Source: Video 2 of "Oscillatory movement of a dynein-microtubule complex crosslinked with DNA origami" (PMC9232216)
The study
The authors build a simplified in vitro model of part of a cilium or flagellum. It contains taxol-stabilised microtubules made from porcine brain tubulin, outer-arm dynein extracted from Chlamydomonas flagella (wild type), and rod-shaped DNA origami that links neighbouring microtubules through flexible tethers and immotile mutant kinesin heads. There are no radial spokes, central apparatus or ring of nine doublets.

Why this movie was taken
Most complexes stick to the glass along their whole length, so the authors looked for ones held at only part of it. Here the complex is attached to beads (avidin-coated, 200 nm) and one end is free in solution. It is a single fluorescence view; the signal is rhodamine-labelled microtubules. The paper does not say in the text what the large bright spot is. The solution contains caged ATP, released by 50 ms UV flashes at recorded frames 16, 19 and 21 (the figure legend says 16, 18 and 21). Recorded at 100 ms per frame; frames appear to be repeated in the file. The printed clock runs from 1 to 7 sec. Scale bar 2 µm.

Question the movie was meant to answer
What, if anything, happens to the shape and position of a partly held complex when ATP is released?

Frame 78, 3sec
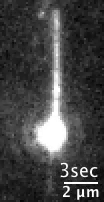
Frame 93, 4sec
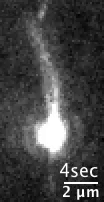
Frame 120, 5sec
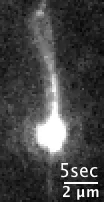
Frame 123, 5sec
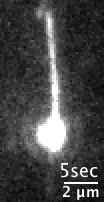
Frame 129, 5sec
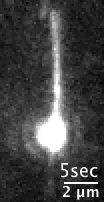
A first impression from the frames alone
The inner strand may take a chord while the outer strand curves, like a string and bow. In frames 102 and 113 two strands leave the held mass, separate by about 0.4 µm and rejoin farther out. The strand on the inside of the bend looks straighter than the outer one. A chord-like inner strand would suggest tension there, whereas a bowed one would suggest compression and buckling. Geometry also changes the size estimate: a separation of 0.4 µm with a turn of about 20 degrees corresponds to a path difference of about 0.1 µm, several times the roughly 20 nm estimated for tightly spaced microtubules. The links must therefore have stretched, detached or been absent locally, yet the strands closed again at recoil. Resolution limits the reading of strand shape.

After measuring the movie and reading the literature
Bent microtubule pair opens like a strung bow
In two ATP-driven microtubule bundles, part of the bundle splits while it is bent into an outer strand that bows and an inner strand that stays nearly straight on average, and closes again; the paper already reports the splitting, and what it says about forces has not been tested.

The forces in these strands could not be tested, and half of the single frames do not show the bow and string clearly. What can be said is about shape, in two complexes.

Two microtubules joined at two places and slid past each other end up with one path longer than the other. Where nothing holds them together, the longer should bow and the shorter cut across. The first reader thought they saw this near the base of the bent complex.

The movie has 67 real frames. At recorded frame 32 the complex swings left and its lower shaft doubles, and ten frames later it is single again. Across these ten frames two strands fit better than one wide or one smeared strand in 47 of 50 bands, by more than 30% in 32. My earlier fit capped the strand width and overstated this. Some frames are also blurred distally. The shaft is wide in all 10 frames with the largest leftward bends, in 1 of 7 with slightly smaller ones and in none of 29 others, but nine of the ten belong to one event, and the tenth, recorded 46, is not clearly two strands.

Averaged over recorded 35-38, the inner strand departs from a straight line by 7 ± 16 nm and the outer by 110 ± 15 nm; synthetic images show the method can tell these apart. Frame by frame, 5 of 10 are clear, and one nominally reverses. Video 3 is firmer: of 34 frames passing a fixed test for an open loop, the outer strand is the more bowed in 33, and none of the 8 usable frames before frame 10 passes.

A link spans about 108 nm, so none can bridge a gap of about 430 nm. Links were absent or had let go, which cannot be told apart. The reader argued from path difference, but the paper allows sliding of up to about 190 nm.

Inner tension and outer compression of 0.8-8 pN would fit a free tip and the reported 30-35 pN of the array. But relaxed microtubules are straight too, and the tip meets an immobile spot in several frames.

The authors describe the separations, suggest missing or displaced origami, compare lengths in this same frame (about 130 nm) and state for Video 3 that one strand bows. Elastic theory for such pairs is published (PMC8728166). What is added is the curvature comparison and the bend at which the shaft opens, which is small; the force reading awaits labelled strands.

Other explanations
1. Motion blur of one strand: 5% for the whole opening, likelier in single frames. For: the distal shaft is also wide in recorded 32, 36 and 41 (3.6, 3.3, 5.7 px against 1.8 in 31), and recorded 46 may be blur. Against: it is fairly narrow in 34, 35 and 38-40 (2.1-2.5 px) while the base is double; a smeared-strand fit loses to two strands in 47 of 50 bands.
2. Defocus or lift from the focal plane: 5%. Against: one strand of any width also loses in those 47 bands.
3. Split held open by separate anchorage at the bright mass, with no lower join: 20%, a variant of the main explanation. For: the join is under glare. Against: separation falls from 8.5 to 6-6.5 px toward the mass in recorded 35 and 38.
4. Passive bend with the tip caught on the immobile spot: 20%, for the forces only. For: contact in several frames. Against: Video 3 has the same geometry with no such spot visible, but is held differently.
5. Equal curvature, difference from fitting: 5% for the mean. For: half of the single frames are inconclusive or contrary. Against: synthetic test and Video 3.

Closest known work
Nearest: PMC9232216 (source, opened): same movie, separated region, length comparison and link explanation. Left as new: curvature of the two strands compared, the bend size at which the shaft opens, and a force estimate.
PMC8728166 (opened): theory of two mutually clamped filaments of unequal length driven by motors, with matching shapes of dynein-driven microtubule pairs; covers buckling, unzipping and forces between filaments. Differs: no origami, one dynein patch, common seed, length ratios 1.27-1.36.
Aoyama and Kamiya 2005 and Brokaw 2009 (cited by the source, not opened; not found): cyclic association, buckling and dissociation of a doublet pair.

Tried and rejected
Capped free-width fit of a check: replaced by a check. Recorded 46 as a second opening: dropped, two strands not established. Correlation of width with displacement (r = -0.83): replaced by counts, since it rests mostly on one event. Hand-picked frames of Video 3: replaced by a fixed test over the movie. Full-loop path lengths depend on assumed joins. A check gave no output; single-Gaussian centres of a check unused. The negative in Video 1 and Figure 4-video 1 was judged by eye. No bend of similar size to the right was available to test whether the strands swap roles.

